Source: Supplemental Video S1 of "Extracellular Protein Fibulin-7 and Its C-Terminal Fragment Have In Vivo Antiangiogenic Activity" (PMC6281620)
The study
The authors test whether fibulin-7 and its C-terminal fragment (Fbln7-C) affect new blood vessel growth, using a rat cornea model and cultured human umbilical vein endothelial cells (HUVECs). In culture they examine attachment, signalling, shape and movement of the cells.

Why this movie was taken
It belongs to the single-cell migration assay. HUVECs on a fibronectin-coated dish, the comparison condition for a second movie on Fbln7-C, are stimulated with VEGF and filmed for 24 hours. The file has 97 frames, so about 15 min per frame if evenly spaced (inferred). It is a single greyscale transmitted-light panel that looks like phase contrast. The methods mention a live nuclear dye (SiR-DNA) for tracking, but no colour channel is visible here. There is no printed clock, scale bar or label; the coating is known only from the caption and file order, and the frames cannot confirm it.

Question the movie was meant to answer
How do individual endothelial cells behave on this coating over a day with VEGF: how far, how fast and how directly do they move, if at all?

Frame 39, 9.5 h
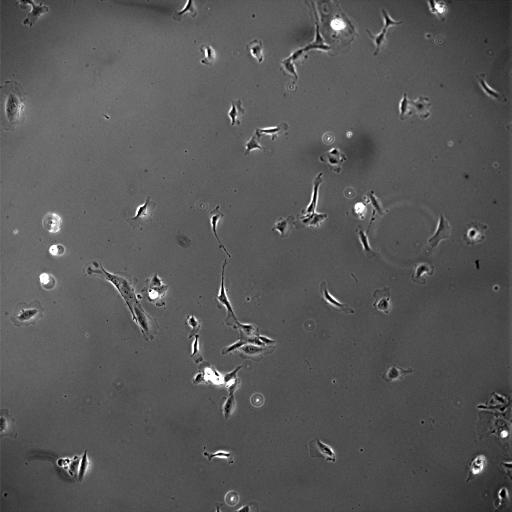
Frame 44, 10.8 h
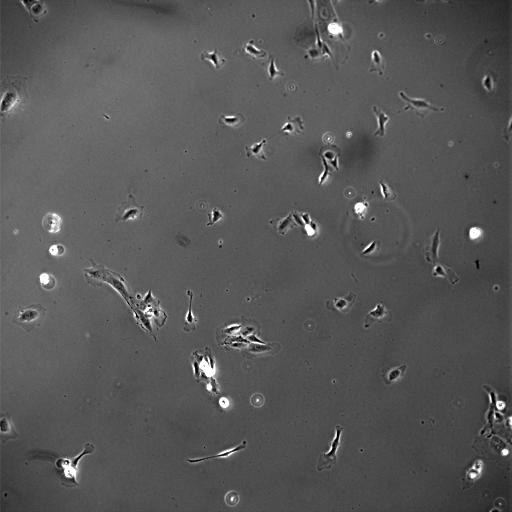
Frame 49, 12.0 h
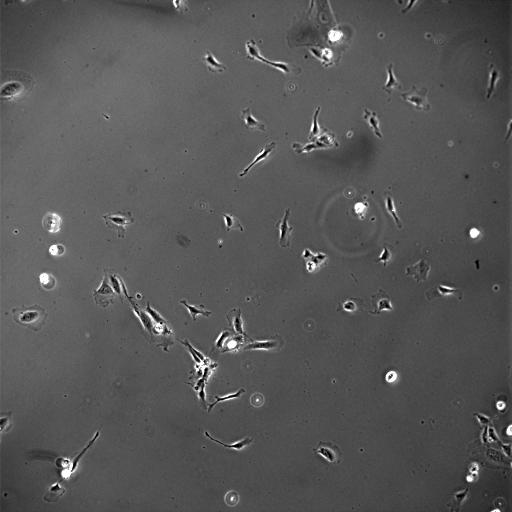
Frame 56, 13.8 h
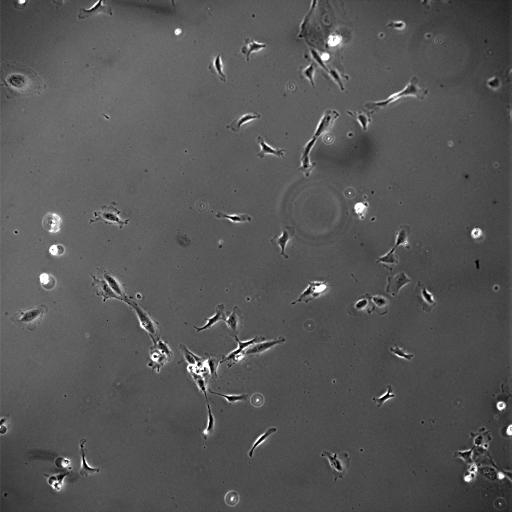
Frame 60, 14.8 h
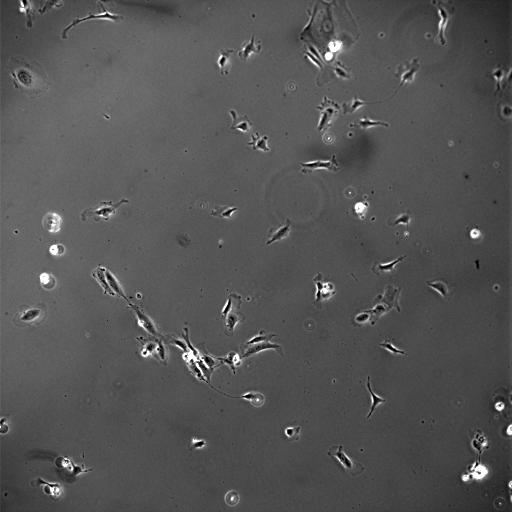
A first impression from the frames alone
Attached cells appear to tow a dying mass for hours, and it stops when they let go. Seen: compared by eye with the fixed round bodies at the left edge, the bright core shifts steadily up and left from about 9.5 h to about 20.5 h, by roughly a tenth of the field width. It then stays almost fixed from about 21.2 h, when the survivors lose their last visible link, to 24.0 h. The notes treated it as a passive hub and did not report this drift. Inference: living cells dragged a probably dying mass by sustained, biased pulling, so the group moved more persistently than single cells did. Alternatives: the centroid moved because members joined, collapsed or respread, or some core cells were still crawling until they died.

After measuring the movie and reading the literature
Living vessel cells shift a clump, then leave
One bright clump of rounded vessel-lining cells really moves in fits and starts for about 11 hours while living cells are joined to it and then stays put, but it changes members and shape as it goes, was not shown to be dying, and stops about an hour before the last living cell lets go.

The first reader saw a bright clump drift up and left for about 11 hours and stop, and read it as living endothelial cells towing a dying mass until they let go.

Two tests go against that reading for this one clump. First, it does not stop on release: movement ended at frame 83, but a living process still touched the upper tip through frame 86 and was gone at frame 87, 45-60 minutes late. Second, the load was not plainly dead: spread cells rounded up to form it near frame 37, several spread again by frame 49, and its texture kept changing until frame 83. A death marker, force measurement and link cutting would be needed, and none can be run here.

The drift itself is real: 62.6 px net, an eighth of the field, in four bursts separated by stalls, while fixed bodies move at most about 1.5 px. Afterwards the remainder is as unchanging as those bodies. A vesicle moved as far as the centroid over frames 49-63, so material was displaced. Over frames 75-83 another vesicle moved about 8 px while the centroid moved about 20, so most of the last burst was reshaping or change of members. I held no vesicle through the whole drift.

Displacement by living members joined to the clump is my best account (about 60%). In this movie 8 of 13 bright bodies with cell material nearby shifted more than 4 px per 8 frames at the median, against 0 of 7 without. In the Fbln7-C movie it was only 2 of 13 against 0 of 10, and 2 of those 10 made a larger move in some window, so nearby cells are often not enough. These counts include live rounded cells. One Fbln7-C event is clear: a mass follows a long process for about 41 px and is still within a frame of the process leaving, at the field edge. It may be part of a living cell. The main rival, that core cells crawled until they died or left, is not excluded (about 25%).

Greater persistence than single cells is not established.

The source paper reports single-cell motility only (Fig. 5 and supplement). The nearest paper, on astrocytes gathering dead cells, already shows living cells moving corpses; amoebae drag beads and epithelial arms push apoptotic targets. What is left is the endothelial setting, in one ambiguous case here and one like it: modest interest.

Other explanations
(a) Core cells were still alive and crawling, and the core stopped as they died or left (about 25%). For: re-spreading at f46-49, deformation to f83, stop with a link still present to f86. Against: nothing decisive; vesicle motion fits this as well as towing. 
(b) Mainly a centroid artefact from members joining, leaving and reshaping (about 12%). For: f75-83, vesicle 8 px against centroid 20 px. Against: f49-63, vesicle equals centroid. 
(c) Towing of an already dead load, with the stop caused by release (about 3% for this core). Against: 0 of 1 for timing in S1 (45-60 min early). For: the S2 event, 1 of 1, stop within a frame of release, though that mass may itself be part of a living cell. A slack last link, or the load sticking to the dish at f83, cannot be excluded. 
(d) Stage drift or flow (<1%): fixed bodies move 1.5 px or less.

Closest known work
Nearest: PMC3312890 (opened by keyword). Astrocytes attach processes to dead cells and gather the corpses; a neuron pulls a dead cell towards itself. Same: living cells displace corpses by adhesive processes. Differs: astrocytes do not migrate, corpses float freely, engulfment follows. 
PMC6364505 (opened by keyword): crawling Dictyostelium drag beads larger than themselves; beads are still unless touched. Differs: amoebae, inert beads. 
PMC13522565 (opened by keyword): epithelial arms in zebrafish push apoptotic targets, which disperse without their own motility (citing earlier work). Differs: pushing, in vivo, engulfment. 
PMC5712531 (abstract only): endothelial cells can engulf apoptotic cells. 
Left as new: only the setting, a HUVEC clump shifted and left on a coated dish, one case in S1 and one similar in S2. Ten title-and-abstract searches found no endothelial example, which is weak evidence of absence.

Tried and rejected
First threshold tracker lost the core; replaced by a mean-shift centroid. Template back-track slipped off the vesicle before f74. The dark-spot tracker worked only for f75-97, and its re-track of the earlier ring started in the wrong place and was discarded, so the f49-63 vesicle rests on the template track alone. Apparent 3 px recoil at f83-87: a brightness change, texture lag zero. 'More persistent than single cells': 20-frame straightness 0.57 against cell median 0.31 (IQR 0.15-0.44, n=32 track windows), but core steps are smaller (2.5 against 3.2 px), net travel 29.3 px lies at the cells' upper quartile (29.6), core windows overlap, and a cluster centroid averages out wobble: not established. Frame-level contact counts (S1 0.21 against 4.63 px per 4 frames; S2 reversed in its lowest bin, 1.75 px, n=25) repeat the same bodies, so I use per-body counts.

